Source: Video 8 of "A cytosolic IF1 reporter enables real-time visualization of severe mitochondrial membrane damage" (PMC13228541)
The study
The authors wound the epidermis of living, immobilised adult C. elegans, mainly with a UV laser, and image how mitochondria and proteins linked to them respond and what later happens to injured mitochondria.

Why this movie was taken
It follows two tagged proteins together in the epidermis around a laser wound. Both are expressed from the adult epidermal col-19 promoter. Green (false colour) is MAI-1::BFP, a small worm homolog of the ATP synthase inhibitor IF1 that lacks a mitochondrial targeting sequence. Magenta (false colour) is GFP::LGG-1, the worm ATG8/LC3 homolog, an autophagy marker. Spinning-disk confocal, single merged panel; laser-wound movies in this study are single planes. The printed clock runs from -00:10 (before wounding) to 50:00, read as min:s; 302 frames fit about 10 s per frame, although the legend says 10 frames per second. Scale bar 5 µm. A white arrowhead added by the authors marks an event of interest.

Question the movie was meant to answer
How are MAI-1 and LGG-1 distributed before and after wounding, and what spatial relation, if any, do they have over time?

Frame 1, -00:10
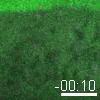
The field, about 14 µm across, lies within the adult worm's epidermis, which is mostly the large syncytium hyp7: one shared cytoplasm under the cuticle, packed with mitochondria. A laser wound breaches its membrane, and from other work, calcium floods in, actin gathers to close the hole, and nearby mitochondria fragment and can be damaged. Two tagged proteins are followed here. MAI-1 resembles IF1, which in other systems binds the F1 part of ATP synthase and restrains ATP hydrolysis when the membrane potential collapses; without a targeting sequence, MAI-1 should be cytosolic while mitochondria are intact. LGG-1 is soluble until it is lipidated onto autophagosomal membranes, where it appears as puncta. The experiment asks whether injury relocates either protein, and whether they meet on the same structures.

Ten seconds before wounding, the epidermis is at rest. MAI-1 fills the cytoplasm diffusely, with only small, ill-defined dim patches, which may be organelles that exclude it. It is much stronger in a band along one edge, probably a thicker stretch of epidermal cytoplasm or a neighbouring epidermal region rather than local recruitment. LGG-1 is faint and diffuse, without convincing puncta or rings, so there is no sign of abundant autophagosomes in this plane. Neither protein outlines mitochondria, and no shared structure is visible.

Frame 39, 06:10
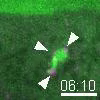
The wounded epidermis concentrates MAI-1 on one discrete structure, and LGG-1 then arrives at its edge. MAI-1 is still diffuse at 00:50, rises locally from about 01:10, and by 02:00 faintly fills a body about 3 µm long, which brightens and sharpens into a rounded head with a narrow tail by 04:00. Pre-existing cytosolic protein probably drives this, since minutes are short for new synthesis. The body is probably an injured mitochondrion whose membranes have become permeable, letting MAI-1 in to bind F1. No mitochondrial marker confirms this here, but in a companion movie MAI-1 moves onto TOMM-20-labelled mitochondria. There it marks many of them around the wound within about 10 s and spares those farther out, so a single, slower responder suggests that this small field lies away from the wound centre or that the injury is milder.

LGG-1 follows about three minutes after MAI-1: it is faint at the tail tip at 04:00, a bright punctum from 04:30 to 05:30, and dimmer at 06:10, when weaker patches also appear around the head. These sit beside MAI-1 with little overlap, as expected if autophagic membrane is starting to form on the outside. The dimming could be turnover or movement out of the plane; engulfment is not yet visible.

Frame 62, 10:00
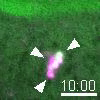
The epidermis now builds LGG-1 membrane along the MAI-1-marked body, in the pattern expected for early mitophagy. The weak patches at 06:10 do mature: by 06:50 LGG-1 forms separate puncta at the head, neck and tail tip. Over the next 80 seconds these brighten and join along one flank and over the head, and the MAI-1-only patch on the opposite side shrinks from about 07:10 and is gone by about 08:20, four minutes after the first punctum. Several phagophores probably start on one organelle, then extend and fuse as LGG-1 is lipidated onto them. One punctum beside the head fades, either merging or leaving the plane.

By 10:00 LGG-1 lines most of the body and overlaps MAI-1 extensively, while the head tip stays MAI-1-rich and the tail is mainly LGG-1. The rounded head has narrowed, through compaction or rotation. No clear ring shows closure, and direct LGG-1 conjugation to damaged membrane remains possible. Bright GFP argues against strong acidification, so degradation has probably not begun.

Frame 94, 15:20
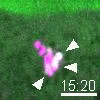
The epidermis keeps adding LGG-1 to the injured body and extends the response beyond it. The head tip, MAI-1-rich at 10:00, now carries strong signal from both proteins, so LGG-1 has spread over the last weakly covered part. From 10:50 the body bulges sideways, and by 15:20 it opens into a V: one arm is rich in both proteins, the other mainly LGG-1 with weaker MAI-1, and they join at the base. A damaged mitochondrion may be bending or dividing, or two adjacent fragments may be becoming resolvable.

A separate LGG-1 punctum appears by 11:50 at the end of a faint strand carrying a little of both proteins. It dims, then brightens by 14:30 as a second forms beside it, and the pair now reaches the LGG-1-rich arm. These puncta lack clear MAI-1, so LGG-1 accumulation need not match local MAI-1 level; they may mark new phagophores or another cargo. MAI-1 persists, with no sign of breakdown or definite closure.

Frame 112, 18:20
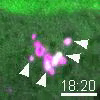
The injured body is now probably breaking into smaller, LGG-1-coated pieces, and one of them is mobile at once. The body keeps its V shape until about 17:10. At 17:20 a spot carrying both proteins appears between the arms, beside the neighbouring LGG-1 pair; it is free by 17:30 and nearly 3 µm farther away by 17:40. By 17:50 a similar spot projects from the tip of the MAI-1-rich arm, and by 18:20 a rounded body about 1 µm across lies clear of that tip. Most simply, one piece left from beside the pair, swung out and briefly touched the arm, so the contact at 17:50 need not be budding from the tip. At 10 s sampling a second piece cannot be excluded. A jump of that size in 10 s suggests motor transport. A smaller double-positive spot sits on the opposite side from 18:10. Releasing pieces would make a large mitochondrion easier to enclose.

In the main body, MAI-1 remains concentrated in compact cores, one now clearer in the formerly MAI-1-poor arm, with LGG-1-rich lobes alongside. In the neighbouring LGG-1 pair, one member has enlarged into a ring-like profile with a dim centre. It may be an autophagosome in section, but its centre lacks obvious MAI-1, so its cargo is uncertain. Neither protein shows overall loss.

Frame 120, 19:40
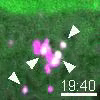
The injured body keeps dividing its contents into compact, LGG-1-associated units, and the smaller pieces become mobile. The MAI-1-rich arm, a continuous rod at 18:20, narrows in the middle and by 19:40 looks like two joined beads, which suggests further fission. The rounded fragment beyond its tip stays separate but drifts back toward the arm. An LGG-1-rich lobe briefly bridges the gap at 19:10, probably contact or membrane exchange, but the two do not fuse.

The other arm loses its MAI-1 core after 19:00, while a double-positive core appears beside the neighbouring LGG-1 pair and sits within one of its lobes by 19:40. The core may have moved there, or come into focus. The pair is therefore no longer clearly MAI-1-free, making mitochondrial cargo more plausible.

An LGG-1 punctum travels over 2 µm away in about a minute, and a double-positive spot lies farther out at 19:40, perhaps carried by motors. Both proteins persist, so breakdown is not evident.

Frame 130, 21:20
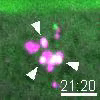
The epidermis continues to split the injured body into separate LGG-1-associated units. The LGG-1 strand joining the neighbouring pair to the main body is lost by about 21:00. The pair's double-positive lobe lengthens from 20:50, and by 21:10 two bodies occupy its place: one beside the MAI-1-poor lobe, the other against the main cluster. This looks like fission, though the 10 s step leaves room for rearrangement. The beaded arm has not divided; it swings sideways as LGG-1-rich lobes gather around it.

The rounded fragment reverses its earlier drift and moves over 2 µm away, probably by motor transport or cytoplasmic flow. At 20:50 an LGG-1 punctum stands close to it, and from 21:00 its MAI-1 lies ahead of its LGG-1. The offset is still there at 21:20 although the fragment has almost stopped, and the main cluster shows no such shift. Motion between channel exposures is therefore an unlikely cause; LGG-1 membrane probably covers only part of the fragment or has moved to one end. The farther double-positive spot is not reliably trackable. Strong signal from both proteins in the main cluster still argues against bulk degradation.

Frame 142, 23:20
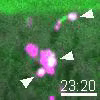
The epidermis is now dispersing the injured material as separate units positive for both proteins. The unit that split from the neighbouring pair is moving off by 21:30, meets the earlier fragment by 21:50-22:00 and reaches the edge of the MAI-1-rich band by 22:20. It dims at 22:50-23:00, probably out of focus, and is bright again at 23:10, ending over 5 µm from the start. This uneven movement suggests motor transport, though cytoplasmic flow could contribute. A second core shifts around the main cluster and by 23:20 is a rounded body barely touching it, while the beaded arm resolves into one compact core flanked by LGG-1.

The two travellers make contact. From 22:10 a thin segment with MAI-1 but little LGG-1 runs between the unit and the fragment's LGG-1-marked end, and it swings round with the unit until 23:20. It may be a strand of injured mitochondrion that LGG-1 has not covered, being stretched by a moving unit, or simply two pieces touching. The MAI-1-poor lobe remains separate and bright, and both proteins persist in the cluster, so bulk degradation is still not evident.

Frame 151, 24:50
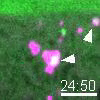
The epidermis exports two units positive for both MAI-1 and LGG-1 in opposite directions, while the main cluster keeps its own MAI-1 core. The rounded body still touches the cluster at 23:30 and is clear of it at 23:40. It waits there for 20 s, with a small LGG-1 punctum in the gap at 23:50, then appears at the field edge at 24:10, about 4 µm away after a single 10 s step. The farther unit parts from the MAI-1-only segment by 23:50, drifts over 3 µm the other way, then slips back slightly. Such opposed, stop-and-go motion argues against one bulk cytoplasmic flow and favours motor transport, probably along microtubules, perhaps toward lysosomes. Neither marker shows the destination.

An LGG-1-rich, MAI-1-poor punctum trails the farther unit at 24:10 and then stays behind, either membrane shed in transit or a separate compartment that had been in contact. The partly covered fragment shortens to an MAI-1 dot between faint LGG-1 spots; LGG-1 may be detaching, or parts may be leaving focus. Local loss of signal here reflects departure from the field, so it is not evidence of degradation.

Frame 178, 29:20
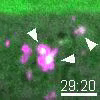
The epidermis now holds two LGG-1-associated MAI-1 cores in the main cluster instead of one. The single core lengthens by 26:20 and becomes two-lobed while staying embedded in shifting LGG-1 lobes. At 29:10 a second core stands apart in a neighbouring lobe, with LGG-1 around most of its edge by 29:20. This fits a piece dividing off and being enclosed, although it could have rotated into focus, and closure is unresolved.

The farther unit leaves view by 25:30, is back against the LGG-1 punctum by 25:50, separates by 26:40, approaches again at 27:30 and is joined by 28:10. The punctum therefore behaves like a partner compartment making repeated contact; whether they fuse is unclear.

The MAI-1-dominant fragment drifts toward the cluster with steady MAI-1. At 27:00-27:30 it regains LGG-1, up to a level similar to its MAI-1, then both signals fade together by 28:20 and leave a faint, diffuse patch. Because the two proteins dim together, defocus is likelier than selective loss of MAI-1, though breakdown after recoating is possible. The MAI-1-poor pair turns and stretches into two lobes. Strong MAI-1 in the cluster still argues against bulk breakdown there.

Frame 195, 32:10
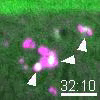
The epidermis keeps reshuffling MAI-1 cores within the LGG-1 cluster and presents another unit at its edge. The second core is at the outer tip of its lobe by 29:50. It then shifts along the lobe's surface and protrudes as a MAI-1-rich cap at 30:50, so LGG-1 had probably not sealed around it. The cap is gone by 31:10, when the main core looks longer. At 31:20 two cores lie side by side inside the cluster; one moves to the opposite side by 31:30, reaches the edge by 31:40, and by 32:10 protrudes as a sphere about 1 µm across, still touching the cluster. The sphere thus came from inside the cluster. Either the long core divided, or the second core briefly merged in projection with the main one on its way across. Crossing the cluster in under a minute suggests that the LGG-1 membrane does not hold the cores fixed.

The farther unit stays joined to LGG-1 material, and by 32:10 its MAI-1 lies between two LGG-1 lobes. This suggests docking or coating from both sides, without proving fusion. A faint MAI-1 patch persists near the cluster, and the main core remains bright, so bulk breakdown is still not evident.

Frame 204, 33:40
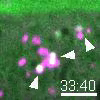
The epidermis is rearranging LGG-1 membrane around MAI-1-marked material rather than progressively sealing it. In the farther unit, one flanking LGG-1 lobe shrinks and separates by 32:40 while another brightens beneath. By 33:40 MAI-1 sits to one side of this LGG-1 body, with a small punctum standing apart. The two-sided coating I suggested was therefore transient, and repeated docking with moving LGG-1 compartments now fits better. Its MAI-1 also looks weaker, perhaps from defocus or loss.

In the main cluster, the MAI-1 core lengthens from 33:10 into a rod, with one end reaching beyond most of the LGG-1. It may be stretching, turning into the plane or preparing to divide. The double-positive sphere remains attached.

The MAI-1-poor pair splits into two bodies by 33:30, and a nearby LGG-1 punctum brightens without obvious MAI-1, so some autophagic membrane may carry other cargo. The faint MAI-1-dominant fragment rounds up and persists with little LGG-1, which argues against its complete degradation.

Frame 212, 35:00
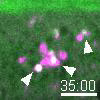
The epidermis condenses the exposed MAI-1 rod back into the LGG-1 cluster. The rod tilts from 34:20, and by 35:00 a compact core remains deep in the cluster with a dimmer MAI-1 patch toward its former outer end. This suggests constriction or early division, though rotation out of the plane could look similar. An LGG-1 punctum appears beside the rod's outer end at 34:10, dims at 34:50, and a bright one sits beside the cluster at 35:00. It lacks clear MAI-1, so it is probably a visiting autophagic compartment rather than a released piece. The double-positive sphere stays attached and round.

The MAI-1-dominant fragment, which had little LGG-1, carries LGG-1 at one end from 34:50, so it may be getting re-engaged. In the farther unit, MAI-1 brightens again by 34:20, making defocus likelier than loss for its earlier dimming, and it again lies between LGG-1 structures at 35:00. One MAI-1-poor body probably moved toward the MAI-1-rich band by 33:50. Bulk breakdown is still not evident.

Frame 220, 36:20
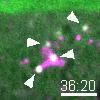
The injured body probably releases another double-positive unit, while its LGG-1 cluster takes in a neighbouring compartment. The MAI-1 rod lengthens again toward the upper LGG-1 lobe at 35:40. By 35:50 only a compact core remains there. At 36:00 a bright sphere carrying both proteins sits on the tip of that lobe, and at 36:10 it lies beyond it. This fits fission followed by passage along the lobe, supporting the early division suggested earlier, although arrival from another plane is possible because no piece is seen in the lobe at 35:50. At 36:20 a much weaker, MAI-1-rich spot touches the lobe instead; it may be the same unit returning partly out of focus, or a different one.

The LGG-1 punctum beside the cluster makes contact by 35:20 and becomes continuous with it as a lobe by 36:10, suggesting docking or fusion. The attached sphere remains tethered by an LGG-1-rich neck.

The farther unit's MAI-1 body separates from its main LGG-1 partner, which breaks into scattered puncta, so that contact was again transient. The body itself still carries LGG-1. The MAI-1-dominant fragment stays faint, with LGG-1 beside it rather than around it. MAI-1 persists in the core and attached sphere.

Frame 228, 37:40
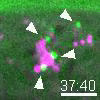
The injured body's pieces leave the LGG-1 cluster and come back to it, so separation is reversible here. The weak spot touching the upper lobe brightens in both proteins by 36:50, moves about 1.5 µm and is clear of the lobe at 37:00, then sits on its tip again by 37:20 as the lobe lengthens. This supports the returning-unit reading at 36:20 and suggests transient docking or a thin unseen tether. The attached sphere dims and loses its visible LGG-1 neck at 36:50-37:10, then is bright and joined again by 37:20, so its dimming was probably defocus. An LGG-1 lobe also detaches and drifts back to the cluster's edge.

The farther unit's body behaves differently: by 37:30 its LGG-1 has fallen by about a third while its MAI-1 holds nearly steady. Defocus should dim both, so LGG-1 is probably being removed from it, or its GFP is being quenched by acid.

At 37:40 MAI-1 appears to lie outside LGG-1, but the core and both spheres are offset by a similar distance, nearly 1 µm, in the same direction. Tissue movement between channel exposures explains this better than simultaneous loss of LGG-1 membrane. MAI-1 cores persist, so bulk breakdown is still not evident.

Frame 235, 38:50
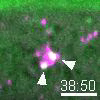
The injured body sends a unit out again, and the remaining LGG-1 cluster draws in around two MAI-1 cores. At 37:50 both proteins coincide again in the core and both spheres, confirming tissue movement as the cause of the previous offset. The upper sphere then leaves its lobe, covering about 2 µm in 10 s, drifts slowly until 38:30 and is gone at 38:40. Such a jump suggests motor transport after release from its dock. The abrupt loss suggests an exit from the focal plane, since degradation would probably dim it gradually.

The upper LGG-1 lobe shortens by 38:50, and a side lobe detaches at 38:00 and fades, so the membrane is still being remodelled. The attached sphere now sits closer in, with LGG-1 at its flanks; closure remains unresolved.

The farther unit's MAI-1 spot remains LGG-1-poor after the channels realign, continuing the decline that began before 37:40, so this piece has really lost its LGG-1 signal while keeping MAI-1. Uncoating, or acid quenching of GFP if the BFP resists acid, could do this. Its MAI-1 halves within 10 s at 38:50, too abruptly for gradual breakdown, so defocus is likelier. The cluster's cores stay bright, giving no evidence of bulk breakdown.

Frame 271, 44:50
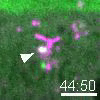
The epidermis reshapes its LGG-1 membrane from compact lobes into long extensions, while some MAI-1 material loses its LGG-1 signal. The main core and attached sphere persist and draw together by 42:00. From 42:30 the main core fades from view while the sphere stays bright, so the one compact core seen at 42:50 is the sphere. The main core returns, large and double-positive, by 43:20, so its gap was probably defocus. An LGG-1 rod without clear MAI-1 projects from the cluster from 43:10, changes direction, and by 44:50 forms a Y spanning over 3 µm, with the core beside its stem. This could be elongating phagophores or membrane tubulation.

The sphere meanwhile loses most of its LGG-1 signal between 43:00 and 43:30 but keeps much of its MAI-1, and remains as an MAI-1-dominant spot, later beside a separate LGG-1 punctum. The core stays double-positive, so channel offset is unlikely. Uncoating, or acid quenching of GFP if the BFP is acid-resistant, could produce this. It repeats what the farther unit did, so it may be a regular step for small pieces.

The farther unit's MAI-1 spot stays bright to about 41:00, then fades by 42:50 among LGG-1 puncta, through defocus or loss. A double-positive body also appears over the MAI-1-rich band by 39:50.

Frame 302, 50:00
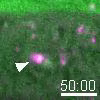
The epidermis draws its LGG-1 membrane into one compact body around the remaining MAI-1 core. The Y gives way to a single rod by 45:00, about 4 µm long at 45:40, which branches briefly, pivots on the core and still extends from it at 46:40. It shortens to a stub by 47:00 and is gone by 47:30. A rounded body nearly 2 µm across remains, with an LGG-1-rich edge around MAI-1. The extension probably retracted or wrapped onto the cargo, though it could have detached or left focus. This is the best candidate yet for an enclosed mitophagosome, but closure is unresolved. The adjacent MAI-1-dominant spot gains a faint curved LGG-1 strand along one side from 46:30 to 48:00, so it may be re-engaged.

Between 48:00 and 48:20 MAI-1 drops by over a third in the main body, and the adjacent spot blurs and dims at the same time. In the main body MAI-1 partly returns at 49:00 and 49:50 and dips again at 50:00. A shared, abrupt and reversible change fits a shift in focus better than cargo breakdown or bleaching, though some loss cannot be excluded. Persistent GFP gives no sign of strong acidification. By 50:00 both proteins still share the main body, so MAI-1 marked the injured structure first and LGG-1 then accumulated on it, but complete degradation is not shown.

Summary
The wounded epidermis appears to mark an injured organelle with MAI-1, then build autophagic membrane on it. At -00:10 MAI-1 is diffuse and LGG-1 faint. From 01:10 MAI-1 gathers on one body, about 3 µm long by 02:00, probably a permeabilised mitochondrion whose exposed F1 binds cytosolic MAI-1. No mitochondrial marker confirms this here, but a companion movie shows MAI-1 moving onto TOMM-20-labelled mitochondria. LGG-1 follows at its edge from 04:00, forms several puncta by 06:50 and lines most of the body by 10:00.

The body opens into a V by 15:20. From 17:20 it apparently breaks into double-positive units, some of which move several micrometres in different directions, probably on motors. Others leave the LGG-1 cluster and return (29:20-38:50), so coating and contact look dynamic rather than steadily sealing. Two pieces lose most of their LGG-1 signal while keeping MAI-1 (36:30-37:50 and 43:00-43:30). LGG-1 extends into a Y at 44:50, then compacts with the remaining MAI-1 core by 47:30. MAI-1 there dips at 48:20 and partly recovers, probably a focus change, and both proteins remain at 50:00. Neither closure nor degradation is demonstrated.

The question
Before wounding, neither protein marks a shared structure (-00:10). Afterwards MAI-1 concentrates first (01:10-04:00); LGG-1 arrives about three minutes after MAI-1 begins, initially beside it, then overlaps extensively by 10:00. They stay associated through apparent fragmentation: double-positive units and LGG-1-flanked MAI-1 cores are clear at 18:20, 29:20 and 36:20, and one shared body remains at 50:00. The overlap is incomplete and changes with time: LGG-1-rich lobes occur without MAI-1, and some MAI-1 pieces lose LGG-1.

The movie answers distribution and order clearly for this wound, but the spatial relation only partly. One plane cannot separate enclosure from contact, and order alone does not show that MAI-1 recruits LGG-1.

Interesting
1. Piecemeal handling. LGG-1 coats the body before it seems to divide (17:20-21:10), so autophagic membrane might help split large cargo. Companion movies also show MAI-1-marked bodies breaking up before lysosomes take pieces in. Confidence in fission is moderate, in LGG-1's role low. Test with fast z-stacks, a mitochondrial membrane marker, and loss of DRP-1, MIRO-1 or early autophagy genes. Early wound-induced fragmentation needs MIRO-1 but not DRP-1 (PMC7044169), and blocking LGG-1 lipidation alone may not stop autophagy (PMC10338037).

2. Reversible contact and loss of LGG-1. Units dock with, leave and rejoin LGG-1 compartments (25:50-38:50), and one MAI-1 spot sits as an exposed cap at 30:50. Two tracked pieces then lose LGG-1 signal without a matching lasting loss of MAI-1. Engulfment may include failed attempts, or these pieces may have been uncoated or had GFP quenched in lysosomes; companion movies show lysosomes around some MAI-1 pieces at roughly 20-35 min. Confidence is moderate for separation and LGG-1 loss, low for the cause. Test with volumetric tracking, correlative electron microscopy, and LGG-1, MAI-1 and a lysosome marker together, with an acid-resistant LGG-1 tag; microtubule disruption would probe transport.

3. Where MAI-1 marks mitochondria. Only one body lights up in this small field, and over a minute after wounding, whereas companion movies show many mitochondria marked around a wound within seconds and unmarked ones beyond. MAI-1 may report a threshold of inner-membrane damage that falls off with distance. Confidence is high for the local accumulation, low for its cause and for selectivity, because the wound centre is not identifiable here. Test with matrix and membrane-potential reporters mapped against distance, an F1-binding MAI-1 mutant, and LGG-1 imaging in *mai-1* mutants to ask whether MAI-1 is needed for recruitment.

